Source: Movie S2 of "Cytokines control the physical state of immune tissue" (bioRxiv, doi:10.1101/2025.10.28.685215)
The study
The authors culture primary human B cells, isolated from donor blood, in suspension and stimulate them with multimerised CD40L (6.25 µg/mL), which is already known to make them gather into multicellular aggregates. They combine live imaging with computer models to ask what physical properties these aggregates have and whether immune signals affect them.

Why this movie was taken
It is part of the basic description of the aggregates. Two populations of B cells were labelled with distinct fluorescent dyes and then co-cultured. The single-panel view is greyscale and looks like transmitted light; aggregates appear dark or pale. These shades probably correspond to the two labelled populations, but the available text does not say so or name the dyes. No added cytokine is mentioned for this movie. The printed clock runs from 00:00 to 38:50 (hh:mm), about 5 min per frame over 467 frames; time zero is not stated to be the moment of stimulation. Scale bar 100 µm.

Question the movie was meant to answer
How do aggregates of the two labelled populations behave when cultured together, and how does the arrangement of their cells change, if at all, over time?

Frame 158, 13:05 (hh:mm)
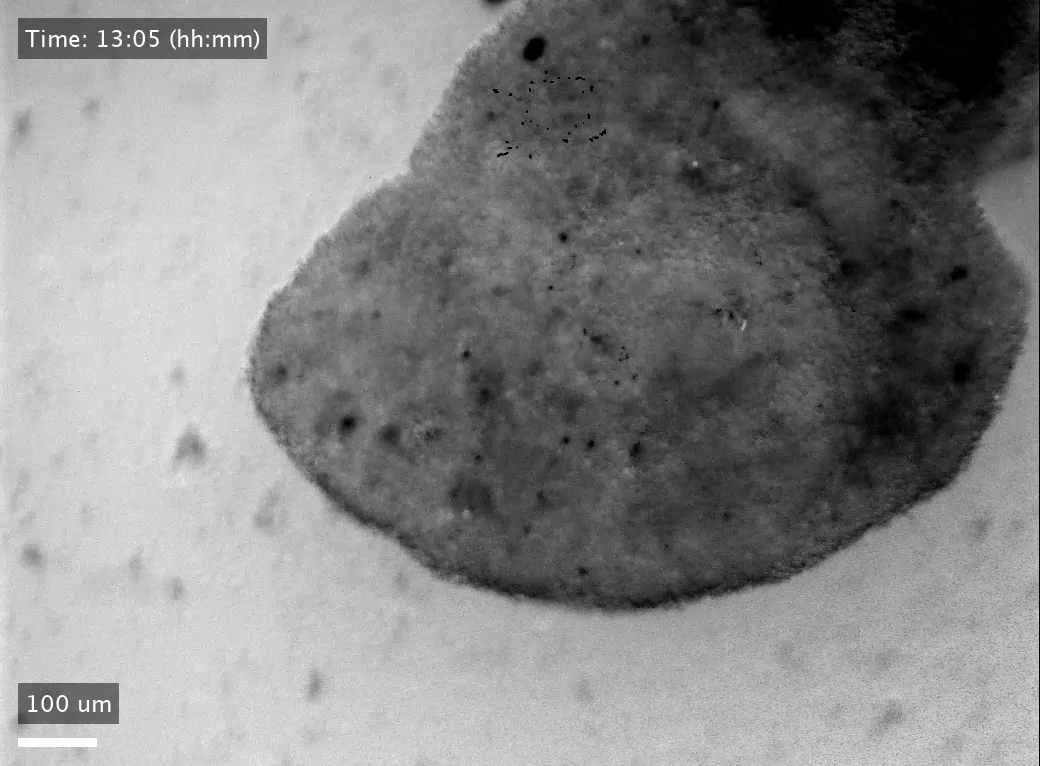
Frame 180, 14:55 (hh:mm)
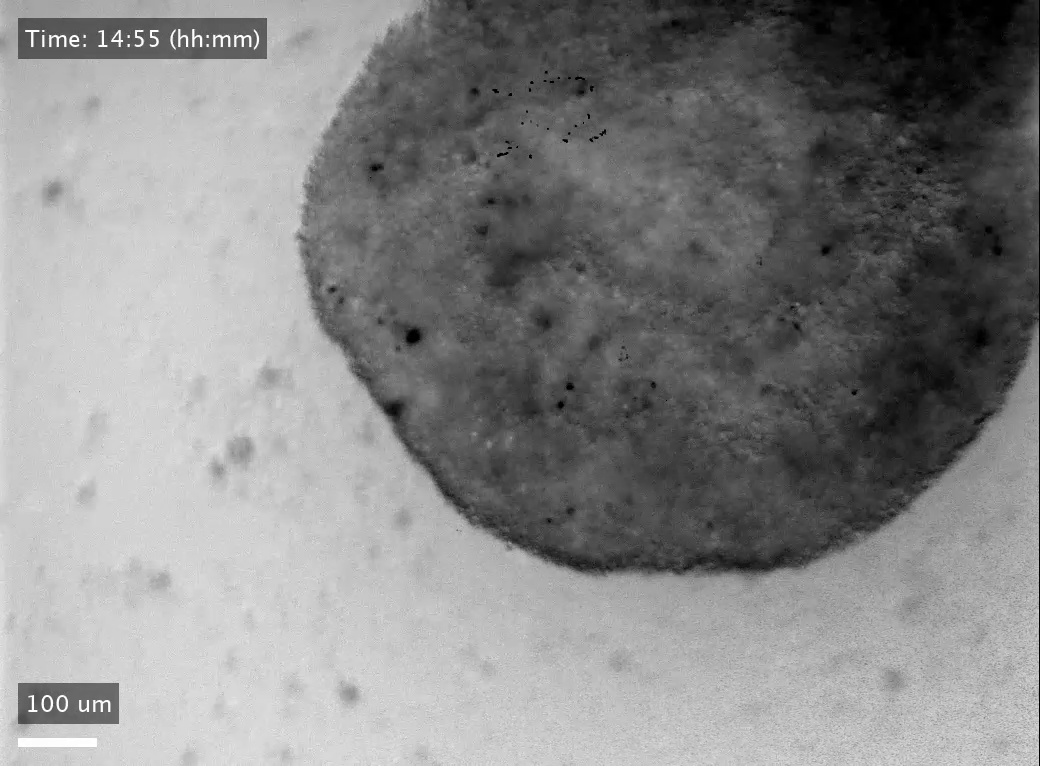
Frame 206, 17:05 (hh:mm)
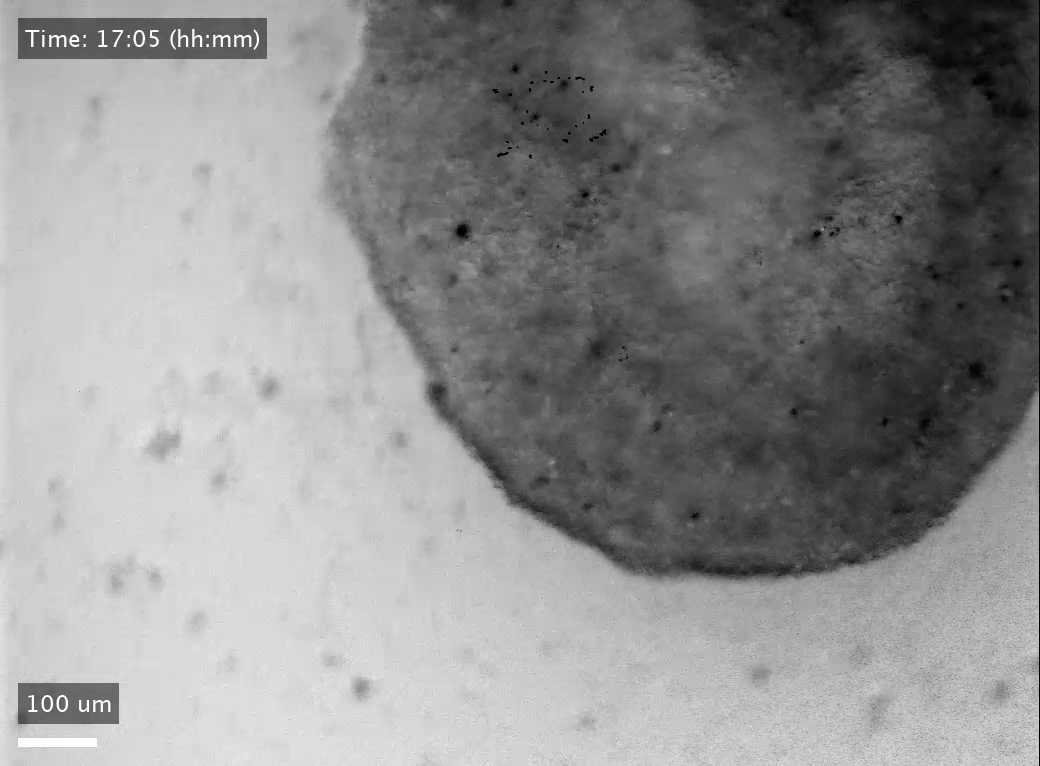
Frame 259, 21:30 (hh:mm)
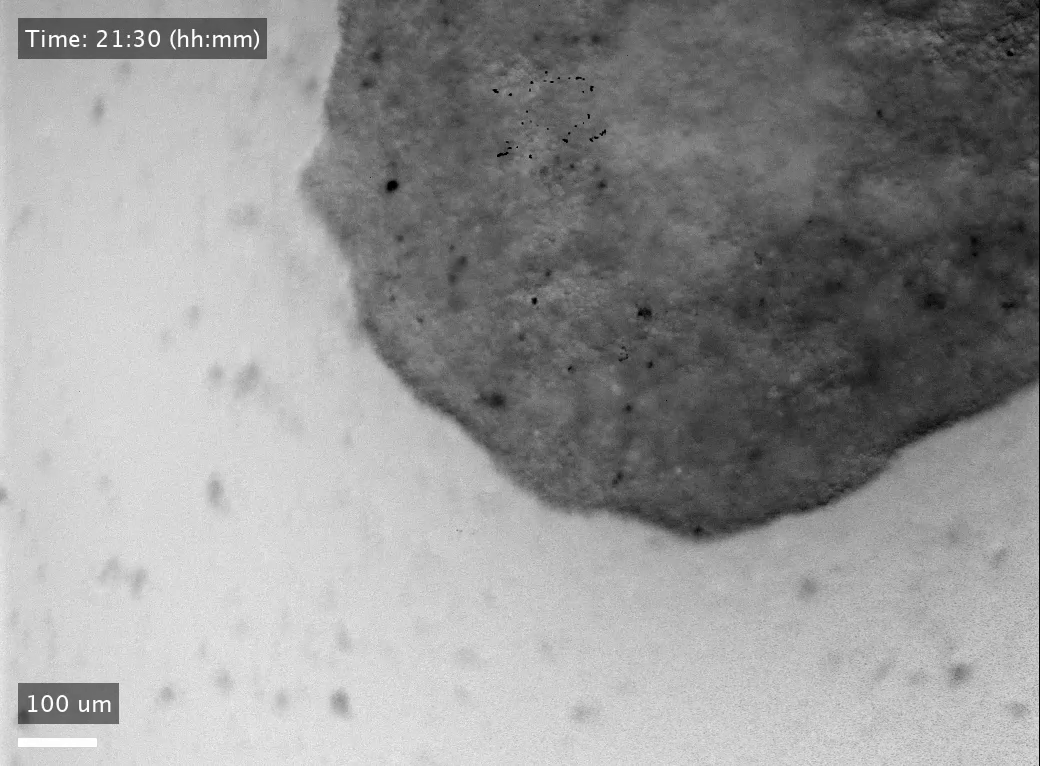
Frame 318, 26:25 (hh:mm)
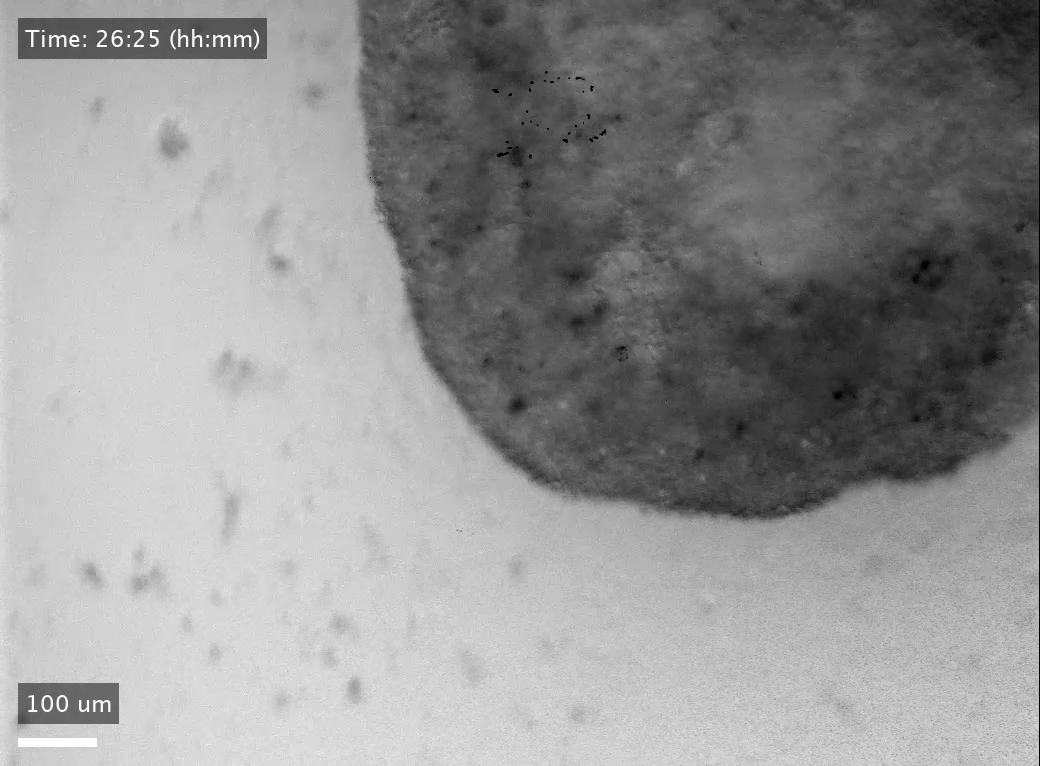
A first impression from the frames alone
A crisp pale pocket appears after blending and is cupped by darker tissue. Seen: a pale band lies against the incoming granular dark aggregate around 13:05. From about 14:25 a central pale area is visible, blurring and returning as a broad patch with a sharp border at about 19:20 and a rounded, cupped edge at 24:00–24:45. It is larger than a few cells and appears within tissue that had become mottled grey. Inference: it may be a late-added pale aggregate being enclosed, partial re-segregation into core and surround, a thin dimple, or a fluid pocket trapped by fusion. Continuity from the earlier band is not established. Simple progressive mixing would not predict it.

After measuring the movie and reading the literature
Smooth pale hollow persists inside fused B-cell mass
In the one large mass filmed after several clumps of human B cells fused, a smooth pale patch with a partly sharp rim lasted at least 15 hours; it looks more like a dent or hollow on the imaged side than a leftover patch of one dyed population, but nothing in the movie can tell a dent from a sealed cavity or a softened core.

What is not known comes first: no section, height map, tracer or viability stain exists for this mass, and there is only one pocket, in one mass, in one field. The feature is solid; its cause is inference.

CD40L-stimulated B-cell clumps fuse and their shades blend. In Movie S2 a central pale patch then opens at 14:40-15:20 and stays for at least 15 h, fading up to about 33 h. Small sharp pockets beside the fusion seam at 13:10-13:55 are separate and close by about 14:20. No repeated frame or frame-wide jump explains it.

Texture is the useful clue. Across eight time points, none of 470 randomly placed tissue discs was as smooth as the pocket and 5 had as few dark specks. Among 86 discs of the same shade, none was as smooth. The same criterion marks open medium between aggregates in earlier frames and no tissue there. The rim is crisp at frames 240, 294 and 300 and soft at 233 and 272. The coarse pattern turns over faster than in neighbouring tissue.

Evidence on the other side: the pocket is much darker than the background, so cells still lie in the light path. At frames 294-320 no sampled tissue matched its shade, so a difference in dye content is not excluded there. The SI describes an overlay of brightfield and dye, so grey level cannot be read as thickness.

The best reading, about 60%, is that tissue is absent from the focal plane: a dimple or arch beneath the mass (40%) or an enclosed fluid pocket (20%). A softened core (18%) is the main rival. An enclosed pale aggregate (12%) fits poorly, since intact pale aggregates were granular and speckled. Re-sorting of dyed populations is least favoured among the biological readings.

In Movie S1, presumably undyed, one aggregate of about 320 um gained a pale centre (1.00 at 75 h to 1.23 at 83 h), in 8 of 11 sightings of its size class against 0 of 76 smaller ones. Movie S3 gave 0 of 42, including 0 of 3 of similar size but younger. Size and age cannot be separated, and this centre, which came without a seam, may be a different thing.

The paper shows this field only to 225 min and mixing to 375 min; no figure shows the pocket. The nearest paper opened reports changing lumens in ovarian cancer spheroids (PMC8358442). What remains is one unexplained pocket in a B-cell mass, and a caution that late grey patterns in this movie do not report mixing alone. Confocal sections with a medium tracer and viability dye would decide.

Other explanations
(a) Softened or necrotic core of an oversized mass, possibly with dye loss: about 18%. For: large mass, central position; the pale centre in the largest fully segmented Movie S1 aggregate came about 9 h after its last clear fusion, without a seam. Against: opens within about 40 min soon after fusion, moves, fades later; S3 aggregates of 48-54 px had none (0 of 3 sightings, earlier age). No viability stain.
(b) A pale, unlabelled aggregate enclosed late: about 12%. For: a pale aggregate fuses at 11:15; the pocket is paler than sampled tissue at 294-320. Against: six samples of intact pale aggregates were granular (0.031-0.056) and speckled (3.9-7.6). Out-of-focus pale tissue above could still contribute.
(c) Re-segregation of the two dyed populations: about 5%. For: shade differs from the cup, and at 294-320 from all sampled tissue. Against: 86 of 86 shade-matched discs at five other times keep their texture; Movie S1, presumably undyed, shows a similar pale centre.
(d) Optics or processing (focus drift, lensing, overlay weighting, compression): about 5%. Against: neighbouring tissue in the same frames keeps texture; the patch moves against fixed image marks.
The dark cup is in-focus, speckled tissue, darker probably because it holds more dyed cells (inference).

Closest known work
PMC8358442 (opened, passages) is nearest: ovarian cancer clusters in suspension coalesce while solid and later form a changing lumen. Same: fusing solid aggregates with a later central space. Differs: epithelial cells, basement-membrane coat, confocal proof, and lumen-bearing spheroids no longer coalesce. Left as possibly new: a smooth, lasting pocket in a still-fusing B-cell mass, if sections show a real space. PMC7387529 (opened, passages): spheroid fusion departs from liquid drops; no pocket in the passages read. PMC12590526, PMC8445475 and PMC13577338: abstract openings only; lumen fluid in ovarian spheroids, cavity growth theory, and necrosis in brightfield spheroid images. No B-cell match in four relevant searches, which match titles and abstracts of open-access papers only.

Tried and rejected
Otsu segmentation by shade merged pocket and left tissue; areas not used. Background division poor. Fine-scale tracking (pocket 0.46 v 0.62 and 0.68) open to low contrast, repeated at coarser scale. Automatic smoothest-disc search failed in much of frames 40-140; replaced by checks. First output of a check seemed to show smooth tissue at frames 60-120 (1-7 discs per frame), which would have gone against me; a check showed these lay in medium. My earlier statement that the pocket had gone by about frame 370 was too early: smooth discs persist to 400. Continuity from the 13:05 band: rejected by eye. Top-row ratios near 2 in a check are text labels.

